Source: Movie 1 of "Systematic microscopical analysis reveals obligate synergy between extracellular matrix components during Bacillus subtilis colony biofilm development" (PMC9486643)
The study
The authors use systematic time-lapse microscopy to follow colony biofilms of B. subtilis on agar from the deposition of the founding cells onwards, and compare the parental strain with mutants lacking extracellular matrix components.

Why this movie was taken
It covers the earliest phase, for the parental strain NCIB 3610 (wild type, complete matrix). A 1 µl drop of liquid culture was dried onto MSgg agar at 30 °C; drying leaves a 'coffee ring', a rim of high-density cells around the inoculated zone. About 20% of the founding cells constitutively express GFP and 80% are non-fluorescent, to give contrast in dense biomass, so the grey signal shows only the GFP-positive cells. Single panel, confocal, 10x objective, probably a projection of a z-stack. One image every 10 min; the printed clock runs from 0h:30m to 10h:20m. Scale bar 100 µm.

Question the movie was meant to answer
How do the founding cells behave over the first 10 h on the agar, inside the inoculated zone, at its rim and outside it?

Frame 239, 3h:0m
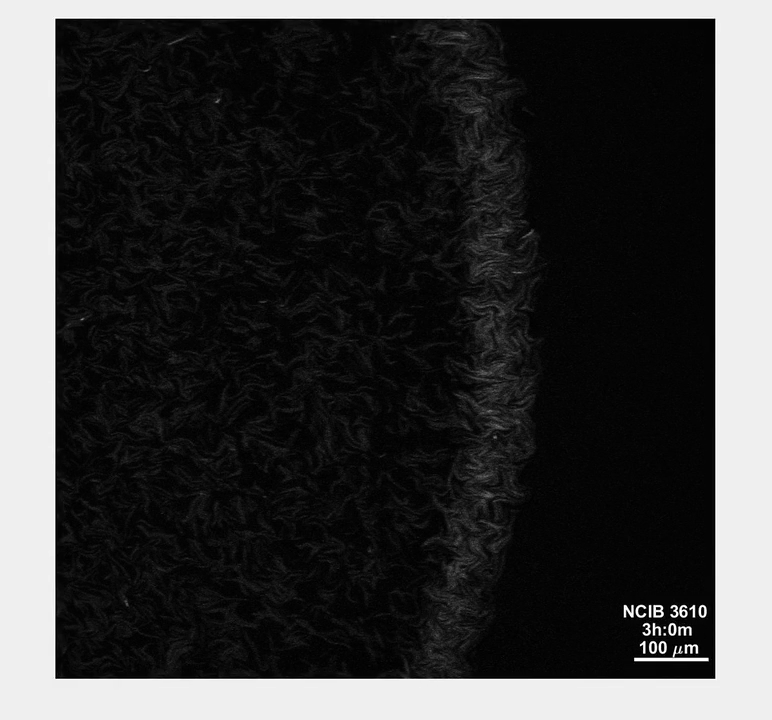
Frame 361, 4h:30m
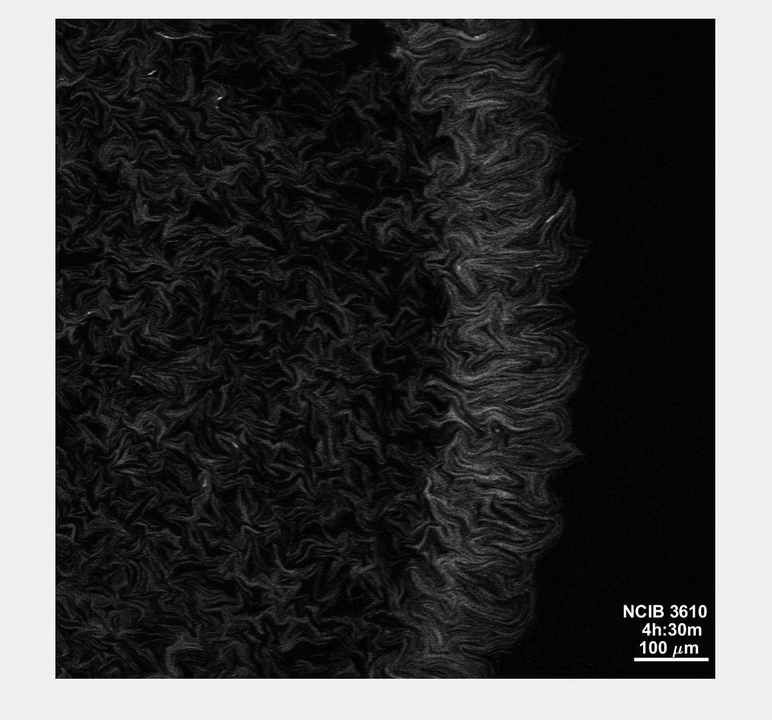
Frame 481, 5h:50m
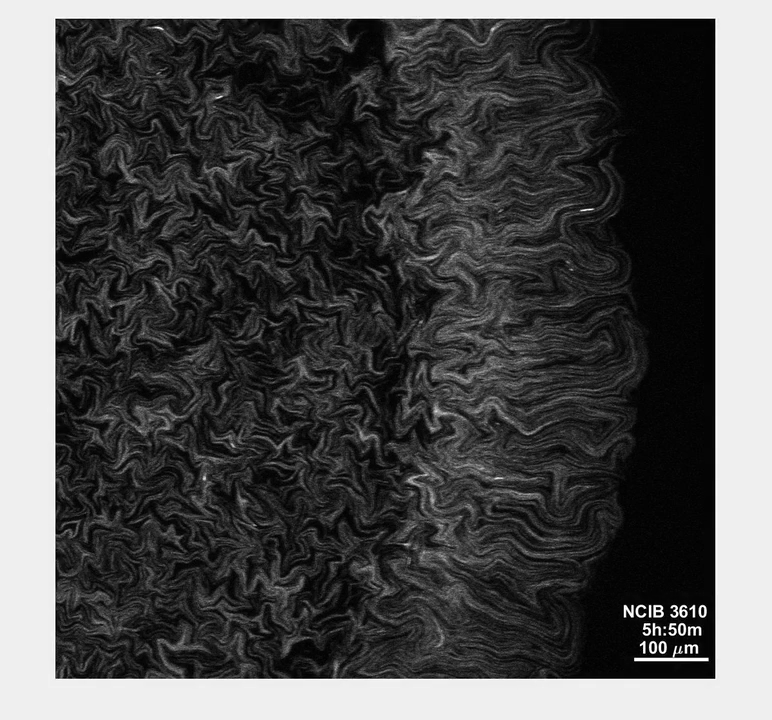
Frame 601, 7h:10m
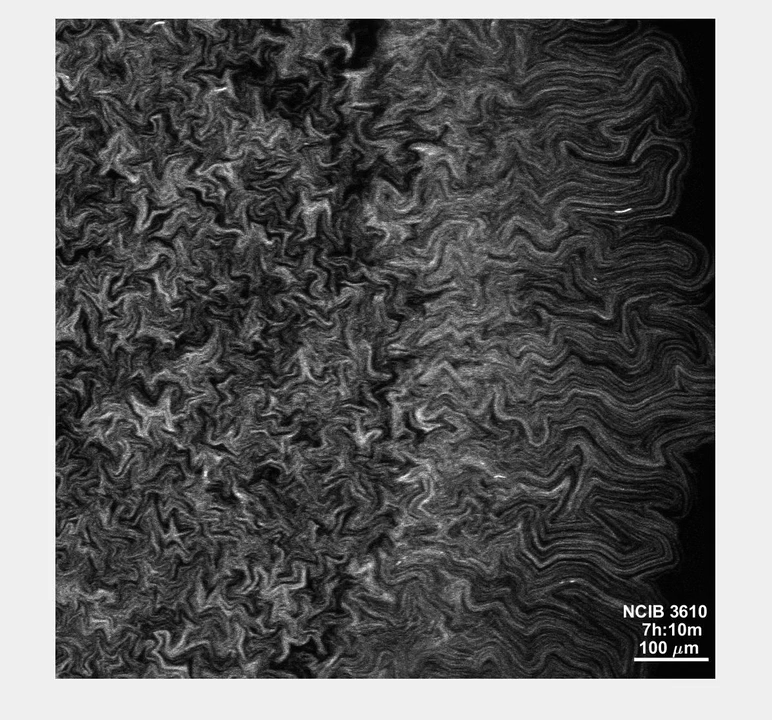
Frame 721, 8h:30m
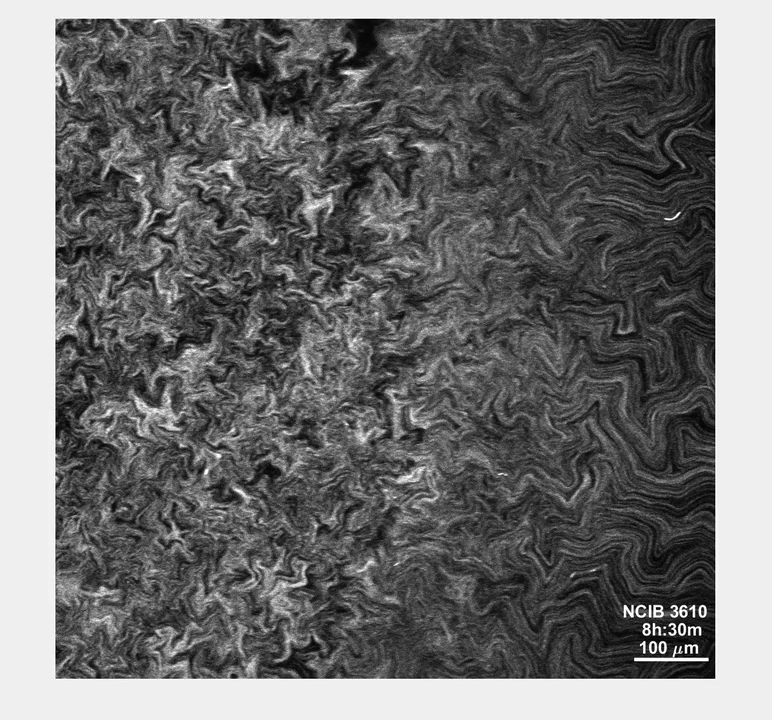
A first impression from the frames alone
A very bright segment rides in the expanding sheet for about 6 h without visibly lengthening. From about 3h:0m to 9h:20m this segment stays roughly 20-30 µm long by eye and only bends, while the rim around it widens more than threefold between 3h:0m and 5h:50m. A chain growing like its neighbours should have lengthened several-fold. It also stays bright, so its GFP is not visibly diluted. I infer growth-arrested or dead-but-intact cells, or a filament blocked in growth, carried passively. If so, it is a built-in tracer of sheet flow and evidence that some cells stop growing very early.

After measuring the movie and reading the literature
A very bright stretch grows, but perhaps slowly
One unusually bright stretch of bacteria in an expanding Bacillus colony is not dead or frozen: over about four hours it doubles in length and gains fluorescence, though in this one case it lengthens only about half as fast as the chains touching it.

What cannot be settled comes first. This is a low-magnification maximum projection with no wild-type replicate, viability stain or z-data, so cell number, division and cause are untested. Of three bright objects measured in three movies, one grew more slowly than its neighbours, one did not and one was inconclusive.

When a Bacillus drop dries on agar, cells at its rim grow as chains that buckle outward. Here one short stretch near the leading edge is far brighter than its surroundings. The first reader saw it ride outward for six hours without lengthening and proposed arrested or dead cells.

The object is real, followed from 3h00 to 9h10, with a precursor brightening from about 2h30. But it lengthens. Fits along its axis give 12.9 µm at 5h00, 18.0 µm at 6h00, 21.5 µm at 7h00 and 25.9 µm at 8h40. Amplitude times length rises at least 2.4-fold between 5h00 and 8h10, a lower limit because the display clips late. Empty agar is constant, so the display was not rescaled. Death or full arrest over this interval is excluded. A pause around 4h00-5h10 is possible.

Part of the reader's intuition may survive. I carried virtual lines through the image flow, which recovers known stretches. From 5h00 to 7h50 a line on the segment stretches 2.06-fold (measured 1.78). Lines 5-12 pixels away stretch about 4-fold; none of 35 overlapping lines is as low as the segment. But lines 25-45 pixels away stretch only 2.1-2.4-fold, and about a third fall below the segment. Adjacent stretch may include unfolding. I put 'truly slower than the chains touching it' at 55%.

Brightness does not imply slowness. In the tasA movie a similar segment lengthened 2.2-fold from 4h30 to 6h00 against 1.7-fold nearby. In tapA a bright founder looks slow, but its fits are noisy and the flow gives no reference. Variation in GFP expression plus modest growth-rate variation could cover all three.

I found nothing about such segments in the parts of the paper and supplement I read, or in Figs 2 and 3; the early analysis reads GFP in interior boxes. The nearest paper opened, PMC4366234, already shows slow and fast B. subtilis cells side by side, and GFP noise is known. What is left is one low-resolution example at a colony rim. It is not a clean passive tracer, because it grows.

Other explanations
1. Growth-arrested or dead-but-intact passenger (first reader). For: rod-like, rides the sheet, lengthens less than adjacent material. Against: doubles in length and gains GFP. About 3% for the whole interval; a temporary pause at about 4h00-5h10 is not excluded, as contrast was low.

2. High-expressing lineage growing normally, with neighbour stretch inflated by chain unfolding or shear. For: the tasA segment is bright and keeps up with its neighbours from 4h30 to 6h00 (x2.2 against median x1.74); lines 25-45 px from the wild-type segment stretch only x2.1-2.4; Fig. 2C gives a population GFP doubling of about 4.4 h for the inoculated zone. Against: 0 of 35 adjacent (overlapping) lines is as low as the segment, and the paper's single-cell doubling at 12 h is 54 min. About 37%.

3. Overlap, tilt or the raised part of a longer chain in the projection. For: 3.87 µm z-steps, no z-data. Against: one sharp-ended object carried about 175 px for 6 h, bending as a rod; tilt alone would need roughly 20 µm of height at the thin edge (my estimate). About 5%.

4. Saturation inflating length: clipping is mostly after 7h40, whereas length had already gone from 10 to 16 px by 7h00. Contributes little.

5. K-state, SOS filament or persister: no marker, untested. A filament blocked only in division should elongate normally.

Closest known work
Nearest: PMC4366234 (passages opened): B. subtilis growth-rate heterogeneity in exponential phase, linked to AbrB level, by live imaging of cells on agarose. Same: slow and fast isogenic cells side by side. Differs: strain 168 derivatives, first 20 min, AbrB-GFP rather than a constitutive marker, no colony rim. Left as new: only one example of a bright, possibly slower stretch embedded in an expanding chain sheet, followed for hours.

PMC4403855 (passages opened): van Gogh bundles; chain loops pushing out at the colony edge; its model draws elongation rates from a uniform distribution. Differs: in the passages read, no slow or bright cells tracked.

PMC6117926 (passages opened): cell-to-cell variation in GFP in B. subtilis. Same: expression noise can give very bright cells. Differs: liquid LB culture, inducible promoter, no elongation of individual cells in the passages read.

PMC2377270 (abstract only): GFP dilution as a measure of division in E. coli. PMC6533293 (abstract only): buckling of chaining B. subtilis. PMC5118428 and PMC4896167 (abstracts only): K-state growth arrest.

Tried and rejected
Measurements against my 'slower than neighbours' reading:
- tasA segment x2.2 (6.3 to 13.8 px, 4h30-6h00) against adjacent median x1.74.
- Wild-type lines 25-45 px away stretch only x2.1-2.4, against x1.8-2 for the segment.
- Regional areal growth, 40 px radius, is about x2.9 over 5h00-8h10, a smaller gap than the x4 of adjacent lines.
- On-segment virtual lines overstate the measured stretch in the wild type (x2.06 or x1.91 against x1.78) and understate it in tasA (x1.94 against x2.19), so flow error is about 10-15%.
- A later tasA comparison (4h50-6h50) gave x2.88 on the segment against x1.70 measured, so the flow or fit fails there; not used.

Inconclusive: tapA bright founder at (249,429), about 5 px (1h40) to 9 px (5h50) while local mean signal rose 7 to 33. Its fits are noisy and local flow gives no growth (areal x0.9), so flow cannot serve as reference; it may be a cluster reorganising. tapA fits after 6h30 and tasA fits before 4h30 and after about 6h10 are unstable.

Failed steps: a first tracker clipped at x=655 (replaced by); two surveys returned no output (presumably timed out). The working survey links 61 long tracks in the main movie, which appear to be mostly bright spots in dense interior biomass, so no frequency is claimed.

